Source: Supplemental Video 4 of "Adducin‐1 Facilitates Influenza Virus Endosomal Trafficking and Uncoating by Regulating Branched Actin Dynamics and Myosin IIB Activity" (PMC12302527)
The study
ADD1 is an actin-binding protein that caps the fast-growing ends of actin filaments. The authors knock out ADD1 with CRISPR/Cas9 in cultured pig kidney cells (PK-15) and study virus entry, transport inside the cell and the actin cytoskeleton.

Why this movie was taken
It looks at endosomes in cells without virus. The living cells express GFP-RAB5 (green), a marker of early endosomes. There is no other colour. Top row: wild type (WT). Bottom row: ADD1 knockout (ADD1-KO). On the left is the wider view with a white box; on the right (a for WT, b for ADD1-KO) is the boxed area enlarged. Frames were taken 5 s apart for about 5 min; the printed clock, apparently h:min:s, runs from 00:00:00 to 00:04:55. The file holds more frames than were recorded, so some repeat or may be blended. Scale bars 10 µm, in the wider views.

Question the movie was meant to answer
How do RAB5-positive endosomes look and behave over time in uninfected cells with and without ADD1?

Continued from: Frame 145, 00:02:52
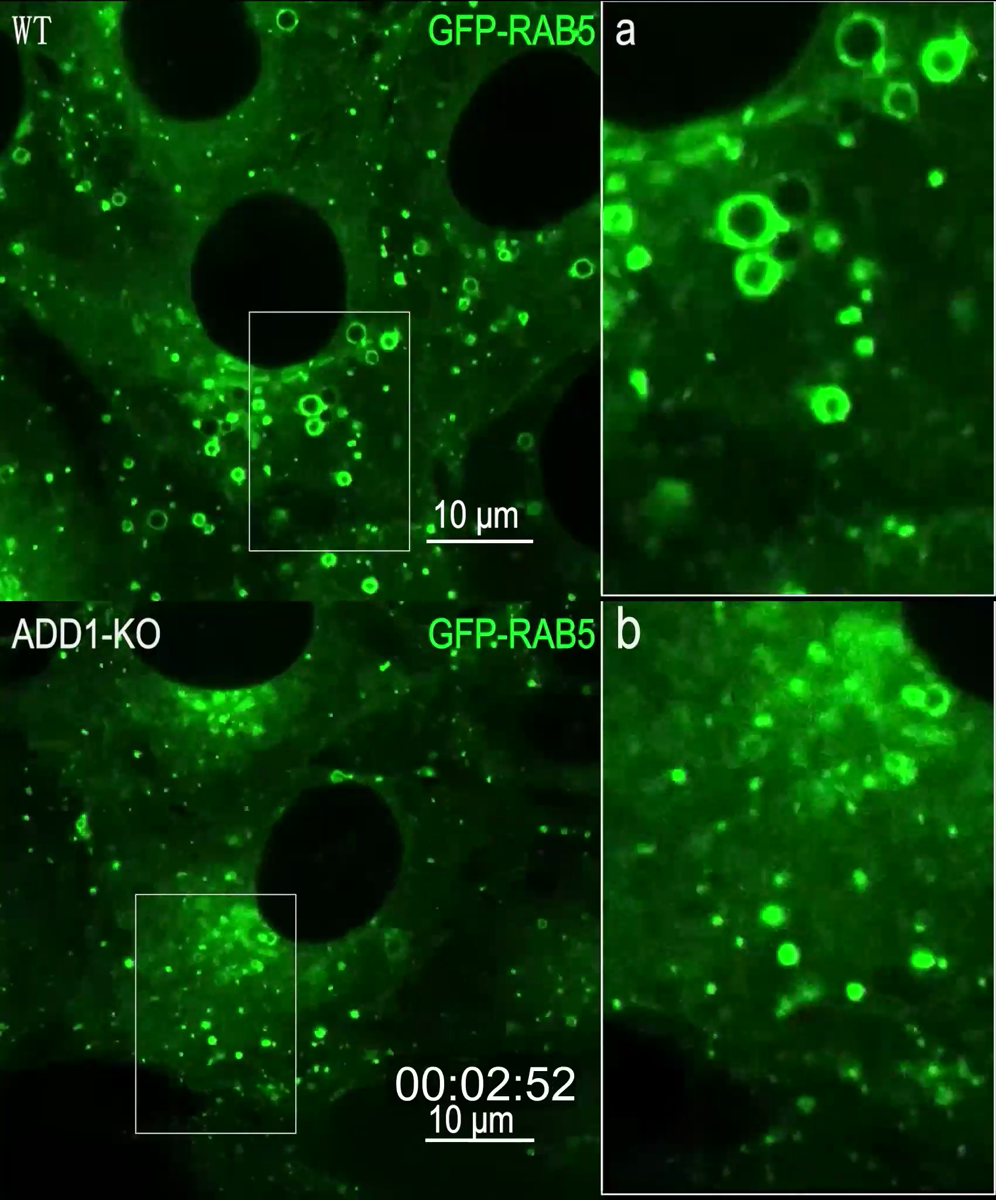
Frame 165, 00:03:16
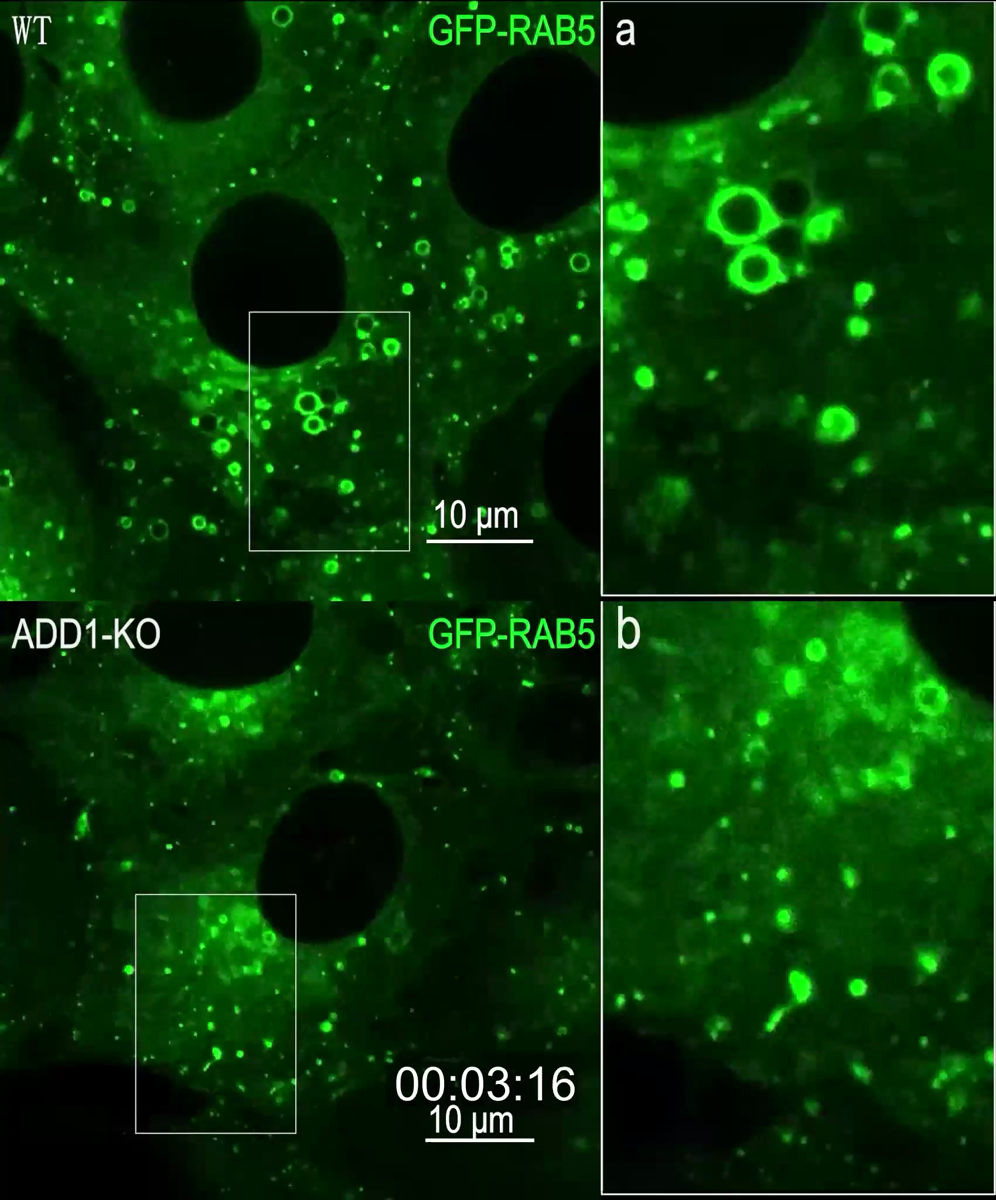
A wild-type fusion candidate builds up beside the thin-coated pair. The compact body that dimmed at clock 172 brightens in place by 177, with a small lumen, so it had only left focus. The blurred lumen-bearing endosome beside it brightens at 177 and then fades toward it by 182, and by 196 the compact body has a second lobe, with its projected area up from about 1.0 to 1.4 µm². That lobe may be the blurred endosome docking, but its path is not followed. Beside the nucleus, the ring draws in its protrusion and is round, about 1.7 µm wide, by 192, which fits fusion followed by relaxation. The large endosome's lumen widens from about 1.2 to 1.5 µm while its outer width stays near 2.5 µm, so its RAB5 coat thins; RAB5 may be leaving, or attached bodies clearing. Its thick-coated neighbour shows an open lumen again from 177, so overlap or tilt had obscured it.

In the knockout, the blurred RAB5 thread sharpens again by 178 in the same place, so it is probably the same structure refocused. Between about 182 and 192 a compact endosome moves just over 1 µm to its near end and by 196 is teardrop-shaped with a beaded tail. Since the thread was there first, docking onto it fits better than this endosome having put it out. The nearby ring loses its touching partner without obvious growth, favouring separation or focus loss over fusion.

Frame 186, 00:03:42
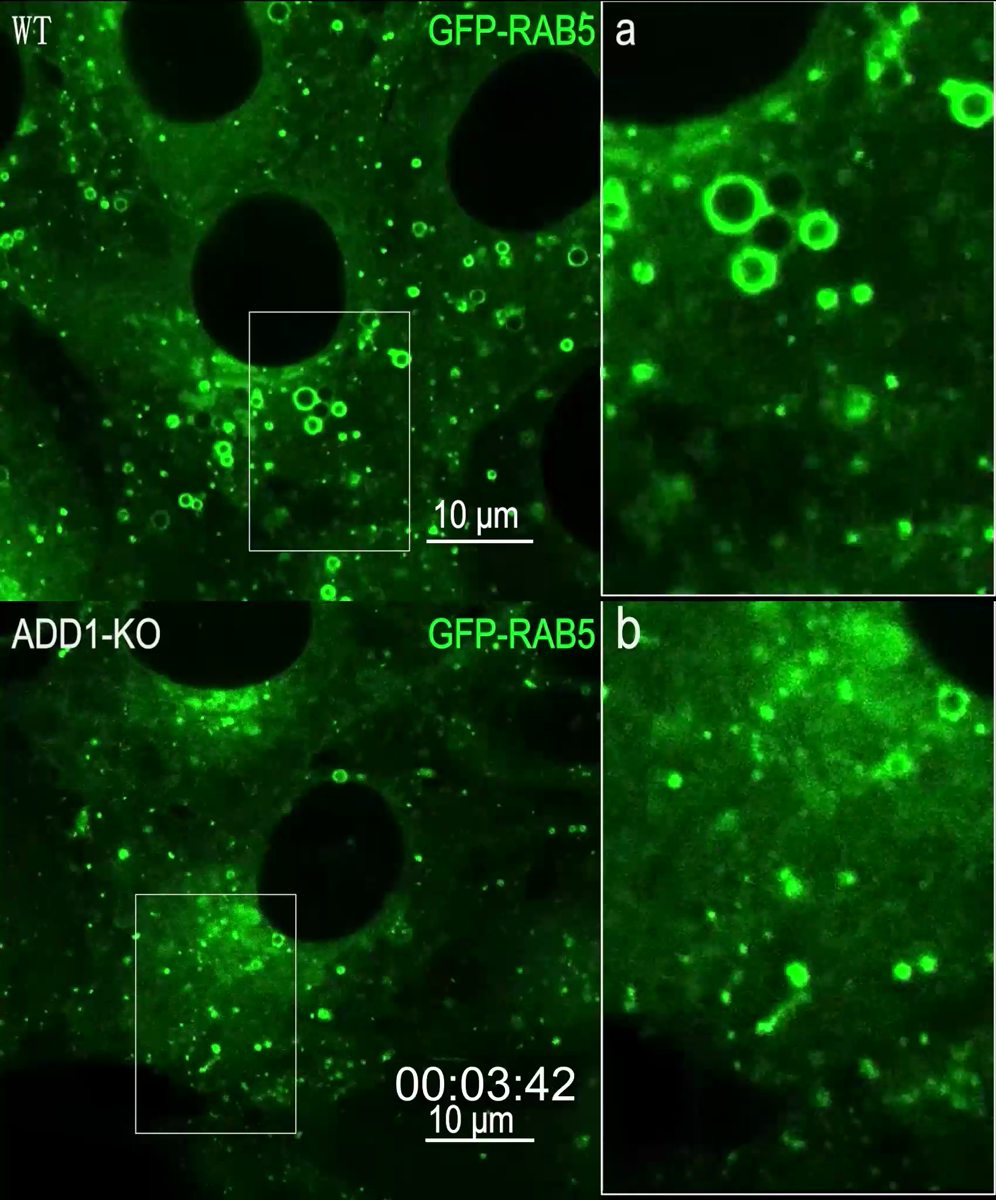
The wild-type body beside the thin-coated pair now completes a strong fusion-like sequence. It elongates into a rod about 2.1 µm long with unequal lobes by clock 203, holds that form at 208, and by 213 is a round ring with a lumen, about 1.6 µm wide, that lasts to 222. Two endosomes of about 1.1 µm pooling their membrane would give a sphere of about 1.6 µm, and no separate compact body remains there afterwards. The partner is probably the lumen-bearing endosome that left focus near here around 163. Its simple return would leave the compact body unaccounted for, although rotation or loss of that body from focus is possible. Two small endosomes touch at 218 and lie apart, side by side, at 222, so contact remains reversible. The large endosome keeps its separate lumen.

In the knockout, the compact endosome loses its teardrop shape and is round by 222, with the thread still against it, about 2 µm long and swollen at its far end. At 212-217 a small spot lies beyond that end across a narrow gap, but the two are continuous again by 222, so this was no lasting cut. Rounding suggests that pull on the endosome has eased. At least 100 s after it first became clear, the thread is still in place, which makes slow turnover plausible, though no wild-type tubule is available for comparison. Another compact endosome travels nearly 2 µm to a neighbour without merging, so long-range movement persists without ADD1.

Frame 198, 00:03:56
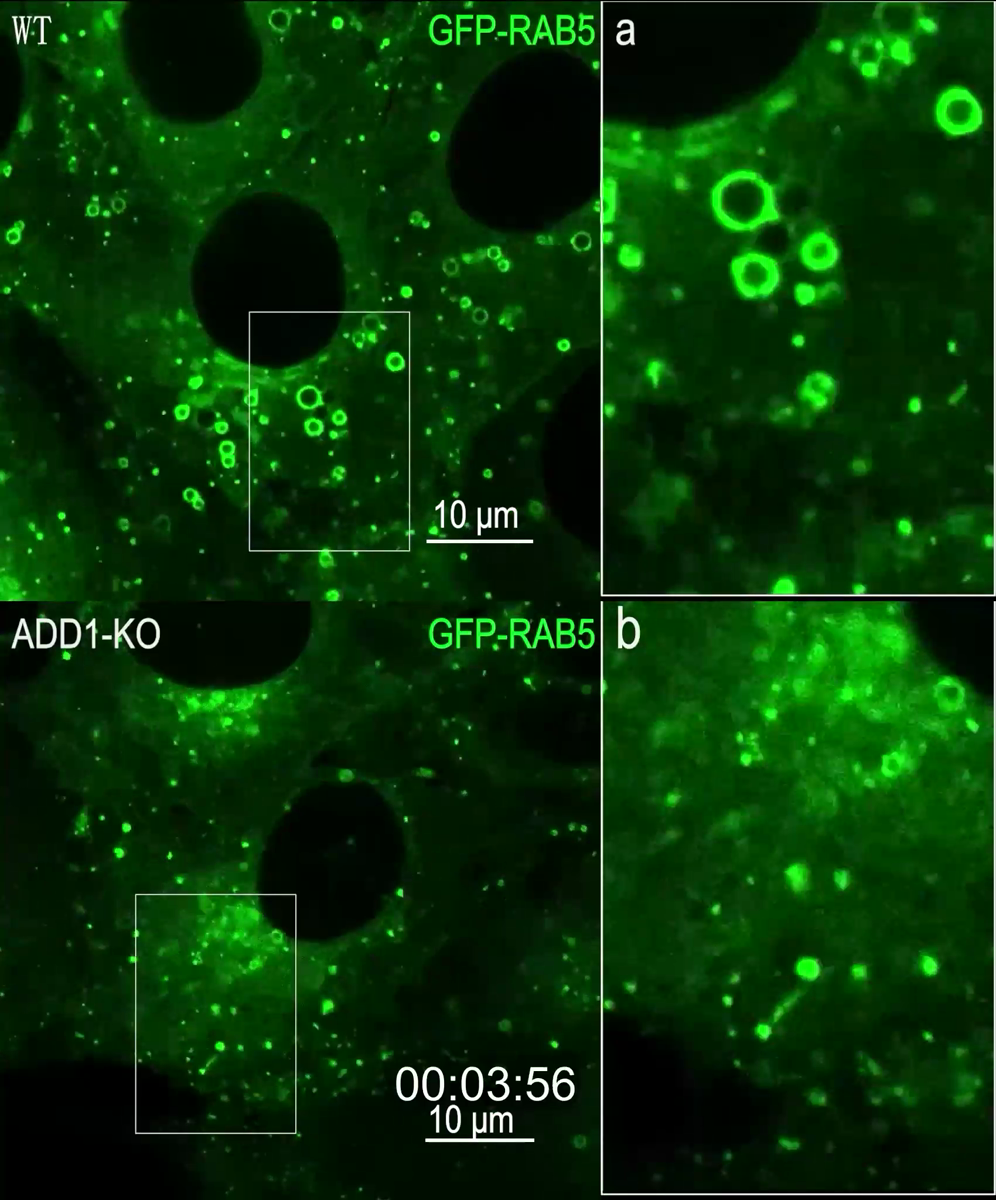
The knockout's RAB5 thread is still uncut by any visible sign, and it has now held this place for about two minutes, allowing for the blur around clock 170. Its far end has become a distinct round swelling, while the compact endosome at its near end sits about 0.5 µm further away, so the two are now about 3 µm apart with a thinner thread between them. A tubule stretched between two bodies would look like this, favouring continuing connection after the endosome rounded up. The thread is faint beside the endosome, however, so a gap remains possible. A neighbouring compact endosome leaves its partner by nearly 2 µm, mostly by clock 226, so knockout contacts are reversible too.

In the wild type, a thick-coated endosome loses its short protrusion and is round by 231, by retraction, absorption or release. The two small endosomes fade at 231, and one returns brightly at 236 with a dim body beside it, favouring focus changes over fusion. The thin-coated pair's dark lumens become less distinct as well, which RAB5 loss alone would not explain.

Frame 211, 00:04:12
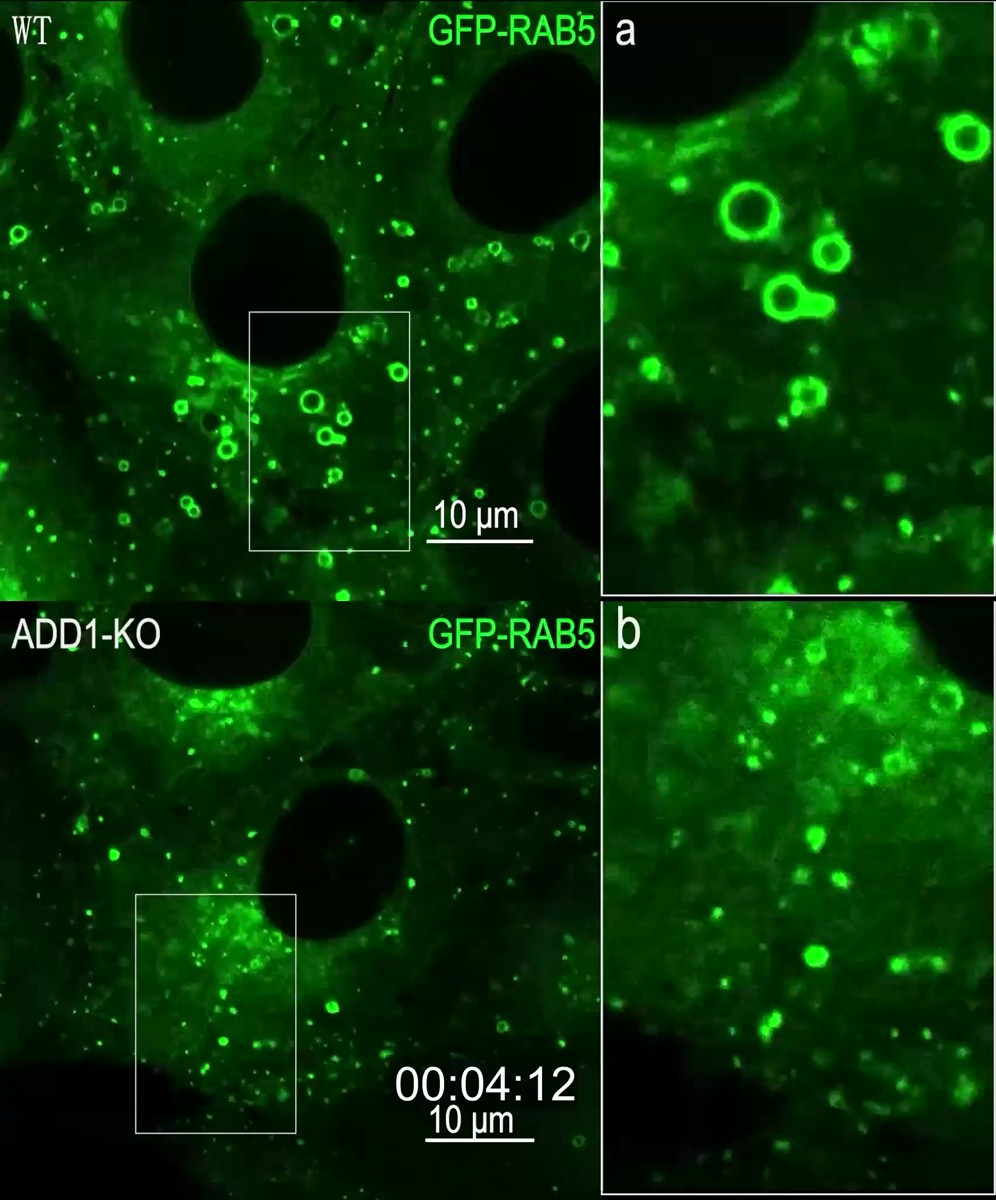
The knockout's RAB5 thread finally gives way after about two minutes. It still reaches toward the endosome at clock 241-244, but by 246 only a short, beaded piece remains at the far swelling, with a faint patch between. By 252 this is a compact two-lobed body, with a gap of over 2 µm to the still-round endosome. Collapse toward the far end fits a tubule breaking near the endosome and recoiling, but because the thread was in place before this endosome reached it, release of a docked endosome explains it about as well. Cutting without ADD1 is thus possible rather than shown. At 252 two neighbouring compact endosomes, about 1.5 µm apart, become linked by a band of RAB5 signal, perhaps a short tubule or a body crossing between them.

In the wild type, the thick-coated endosome moves about 1.4 µm away from the large one and meets the compact body beside it by 241. The pair becomes keyhole-shaped by 247 and stays so at 252. Tethering or an early, incomplete fusion could hold this shape, but no shared lumen is resolved. The thin-coated pair's dark lumens vanish by 247, probably by leaving focus, and the large endosome loses its pointed edge by 252, perhaps as that contact releases.

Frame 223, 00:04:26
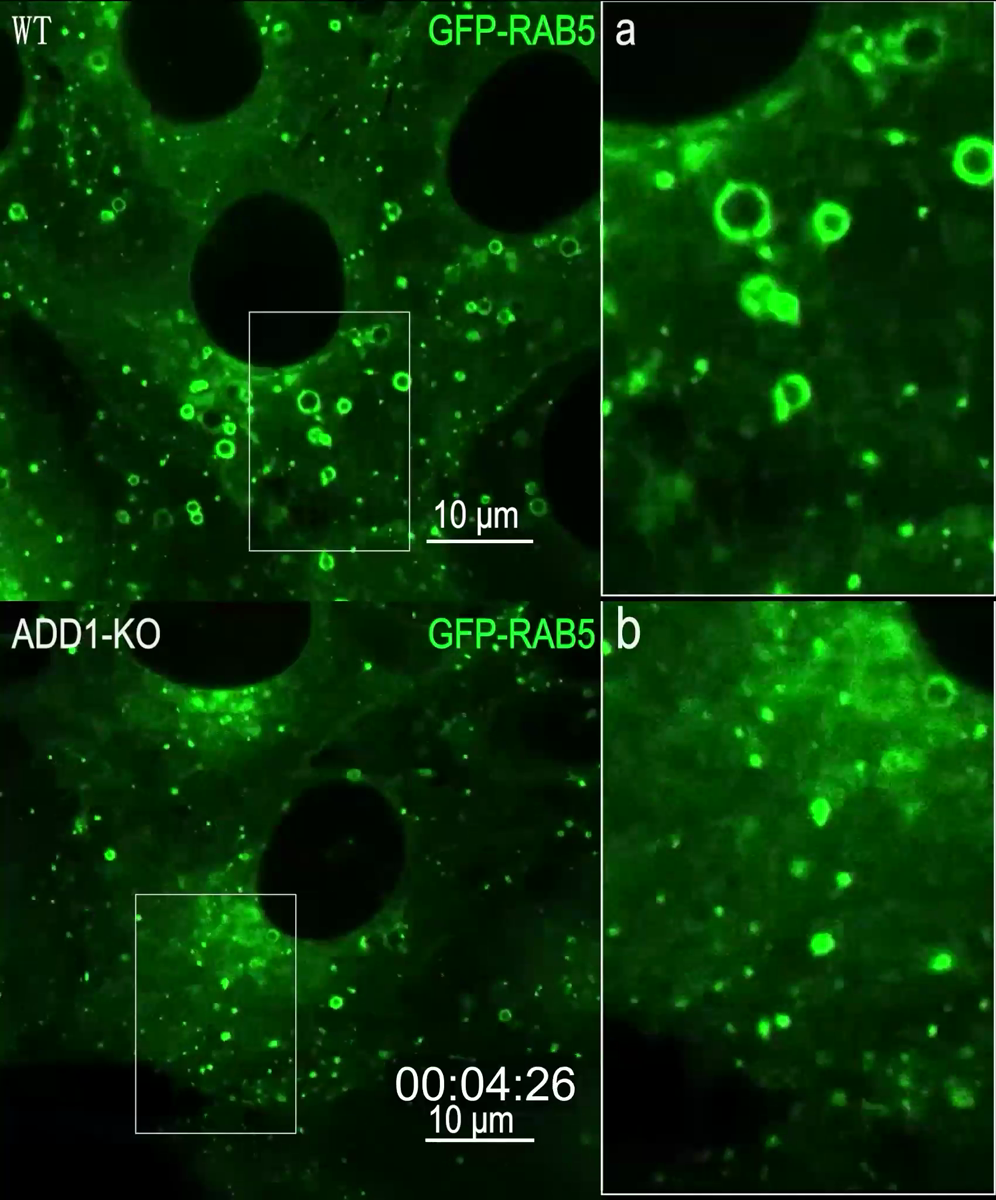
The wild-type keyhole-shaped pair stays joined for at least 25 s without rounding into one body. Its lumen narrows by about clock 262 and is filled with RAB5 signal by 266, when two lobes still lie together. Tethering with tilting or overlap now seems likelier than fusion, since fused membranes usually relax towards a sphere. The smaller ring nearby dips against the pair by 256-259 and is clear of it by 266, so that contact is reversible. Below, small RAB5 spots beside another ring become a continuous tail by about 256 that persists to 266. They may be vesicles docking in a row, or a short tubule forming.

In the knockout, the two-lobed remnant of the thread divides into two separate spots by 266, while the compact endosome stays round and unlinked. A broken tubule fragmenting would do this, as would two touching vesicles parting. The RAB5 band between two other compact endosomes lasts to about 257 and is gone by 262; by 266 one of the two is missing and the other brighter, by fusion or loss from focus. A compact endosome outside the enlarged area shows a lumen, probably by refocusing or swelling, again without ADD1.

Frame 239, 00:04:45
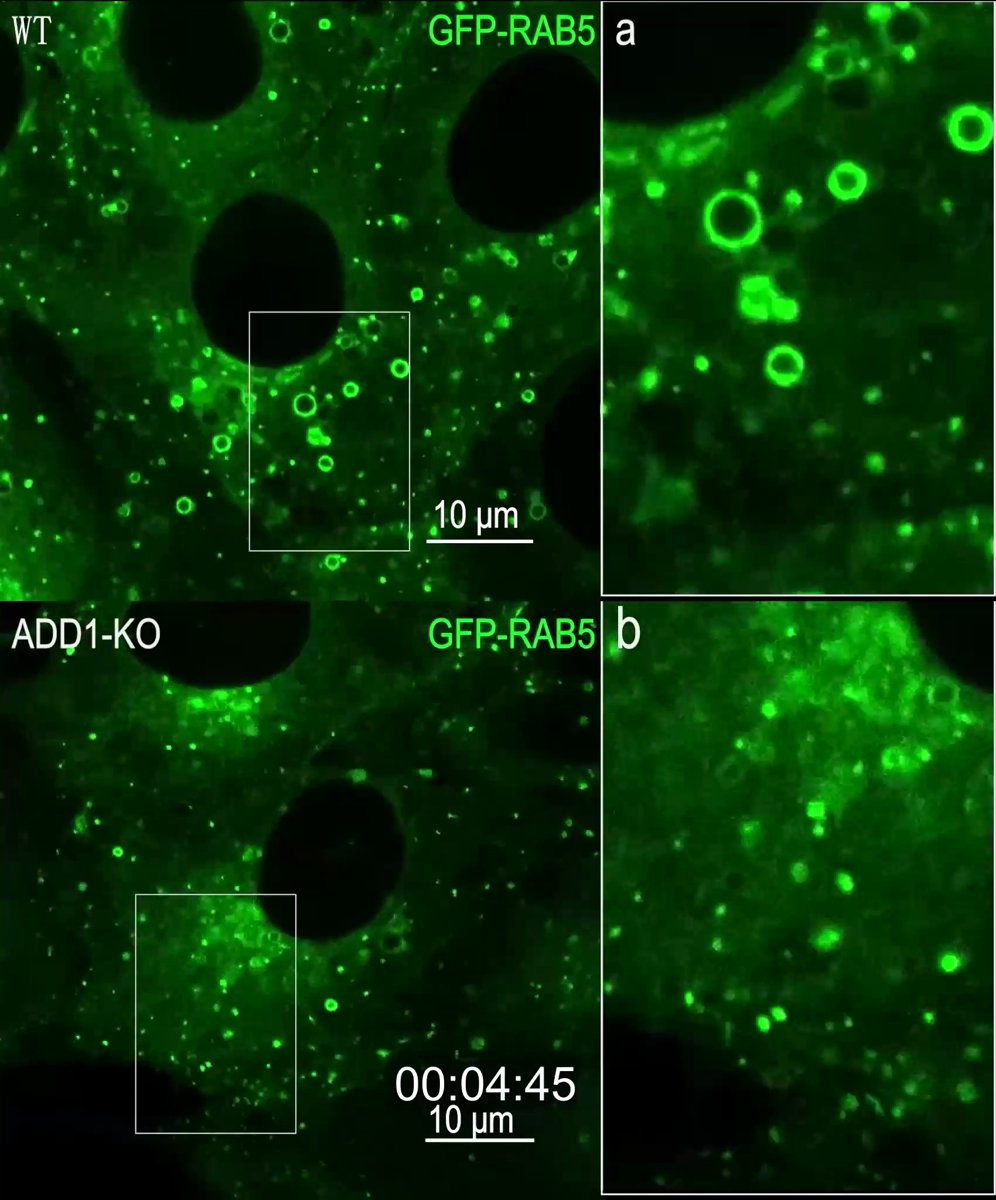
The wild-type endosome with the RAB5-positive tail draws it in. The tail shortens from clock 272, is a small bump by 276-282 and is gone by 285, leaving a round ring with an open lumen. No fragment is seen leaving, so retraction of a tubule or gradual absorption of docked vesicles fits better than cutting, though the tail could have tilted out of focus. The large endosome also becomes smoothly round by 282 as RAB5 patches leave its rim, probably as contacts release. The former keyhole pair takes on a third lobe at 272-276, probably a small RAB5 body that lay between it and the large endosome, because the small ring remains visible well away. It is still a lumpy cluster at 285, which favours continued tethering over fusion.

In the knockout, the two spots left by the thread stay about 0.6-1 µm apart and still look unlinked to the compact endosome, which dims and turns irregular, probably by defocus. Nearer the nucleus, a teardrop-shaped endosome grows a lower lobe by 281 and has a separate spot beneath it by 285. That order fits budding of a vesicle without ADD1 better than a neighbour simply coming into view, though the latter is not excluded.

